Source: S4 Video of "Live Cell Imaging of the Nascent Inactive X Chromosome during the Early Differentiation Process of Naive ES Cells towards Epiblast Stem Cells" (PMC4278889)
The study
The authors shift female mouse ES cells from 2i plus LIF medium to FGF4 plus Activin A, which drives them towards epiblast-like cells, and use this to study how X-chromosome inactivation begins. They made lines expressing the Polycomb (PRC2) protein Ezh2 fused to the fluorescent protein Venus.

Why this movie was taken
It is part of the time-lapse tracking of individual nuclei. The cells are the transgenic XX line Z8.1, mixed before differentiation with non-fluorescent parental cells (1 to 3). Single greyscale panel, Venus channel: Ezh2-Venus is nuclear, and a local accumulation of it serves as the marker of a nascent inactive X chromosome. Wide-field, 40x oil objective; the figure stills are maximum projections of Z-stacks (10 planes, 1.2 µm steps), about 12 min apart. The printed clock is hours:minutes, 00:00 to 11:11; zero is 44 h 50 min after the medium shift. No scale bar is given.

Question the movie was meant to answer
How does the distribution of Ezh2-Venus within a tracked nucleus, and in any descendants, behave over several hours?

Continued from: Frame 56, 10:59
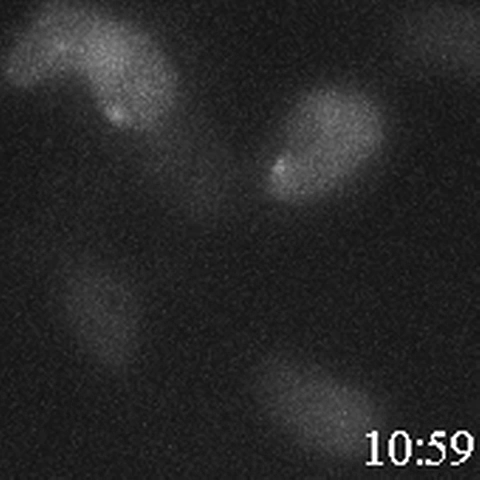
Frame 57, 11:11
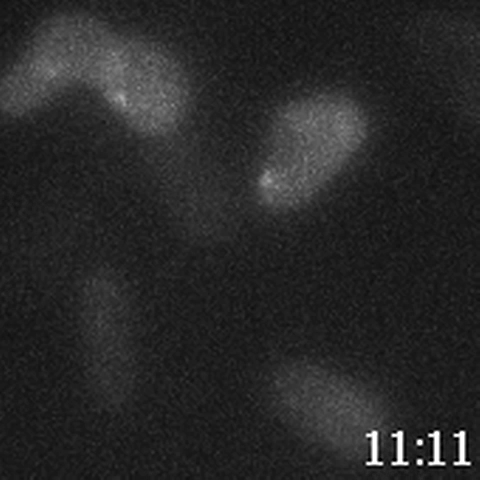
Both daughters still hold one clear PRC2-rich territory just over four hours after division, so the recovered Ezh2 state lasts to the end of the movie. The sister narrows slightly and shifts, with her Ezh2-Venus cluster still at the same end. The first daughter's cluster stays on the inner margin of the arch, but the nucleus now extends well past it; elongation, or a turn that brings hidden nucleus into view, would explain this more simply than chromosome migration.

The faint spot in the other arm persists at about the same contrast as at 10:59, while the brightness at the bend fades as the two nuclei shift. The spot is therefore not summed overlap and is probably weak recruitment in the overlapping nucleus rather than a second X in the daughter. The dim nucleus hardly changes; a second dim nucleus beyond it narrows, and neither has a cluster.

Over the movie, two clusters probably became one, which faded at mitosis and re-formed in both daughters. This fits inheritance of one marked X, but the marker shows neither its identity nor silencing.

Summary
Differentiating female ES cells normally silence one X. In other work, Xist RNA coats that chromosome and helps recruit PRC2, whose subunit Ezh2 deposits H3K27me3. Ezh2-Venus reports this recruitment, not silencing.

One tracked nucleus begins with two Ezh2 clusters, probably both X chromosomes recruiting PRC2; about half of differentiating XX ES cells show two Xist clouds at day 2 in other work, far fewer at day 3 (PMC8206119). The dominant cluster persists, usually near the nuclear margin, while the nucleus deforms and probably turns. The second fluctuates, nearly vanishes by 03:47, returns briefly at 04:11 and is not convincingly separate by 04:47; Xist reversion on one X would explain this, but movement out of focus or overlap could contribute. The nucleus's total Ezh2-Venus rises about 1.7-fold before division while a dim neighbour's level stays steady, probably as the cell grows toward mitosis.

The remaining cluster blurs at 06:35 as the cell enters mitosis, and is undetectable by 06:47. Two bodies are visible at 06:59 and well-bounded daughter nuclei by 07:35. PRC2 gathers locally again in one daughter by 08:11 and in her sister by 08:35. Both hold a clear cluster at 11:11, when another labelled nucleus almost certainly overlaps the first daughter. Dimmer nuclei nearby never form a lasting cluster.

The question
The movie answers partly. Within the tracked interphase nucleus, one Ezh2 accumulation persists for over six hours (00:00, 02:35, 05:23), changing shape and apparent position, while a second probably disappears between 04:11 and 04:47. The rising diffuse pool lowers contrast, but a second cluster of its earlier strength should have remained detectable in the frames from 04:47 until mitosis. The accumulation becomes undetectable around mitosis (06:35–06:59) and is rebuilt in both descendants (08:11–08:48), where it lasts to 11:11.

Loss and recovery of the dominant cluster around division are clear. The identity of the re-formed clusters is not: nothing labels the X or Xist, and the daughters briefly lie partly out of view. This is one lineage, so the movie cannot say how common this behaviour is. Another movie of the study (S1) follows a two-cluster cell through divisions to a descendant that again shows two, so two need not become one.

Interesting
1. Two clusters probably become one without division. The cell may correct biallelic Xist coating, or a tetraploid cell may lose one mark. Moderate confidence in the loss, low in its cause. Allele-specific live Xist labelling with Ezh2-Venus, X-chromosome DNA FISH and ploidy measurement would test this.

2. The sisters regain detectable clusters about 24 minutes apart. Xist recoating or PRC2 loading may differ between them, but orientation could hide a weak spot. Low confidence in a real delay. Faster three-dimensional imaging of many sister pairs, with Xist labelled or H3K27me3 depleted, would measure timing and test chromatin memory.

3. The dominant cluster keeps returning to the nuclear margin, sometimes at a notch or tapered tip, yet appears across the nucleus within minutes (05:59–06:11). A lamina-associated territory may ride on a rotating nucleus. Moderate confidence in peripheral placement, low in tethering or rotation. Lamin and second-locus labels, with lamin B receptor depletion or motor inhibition, would distinguish rotation from chromosome movement.

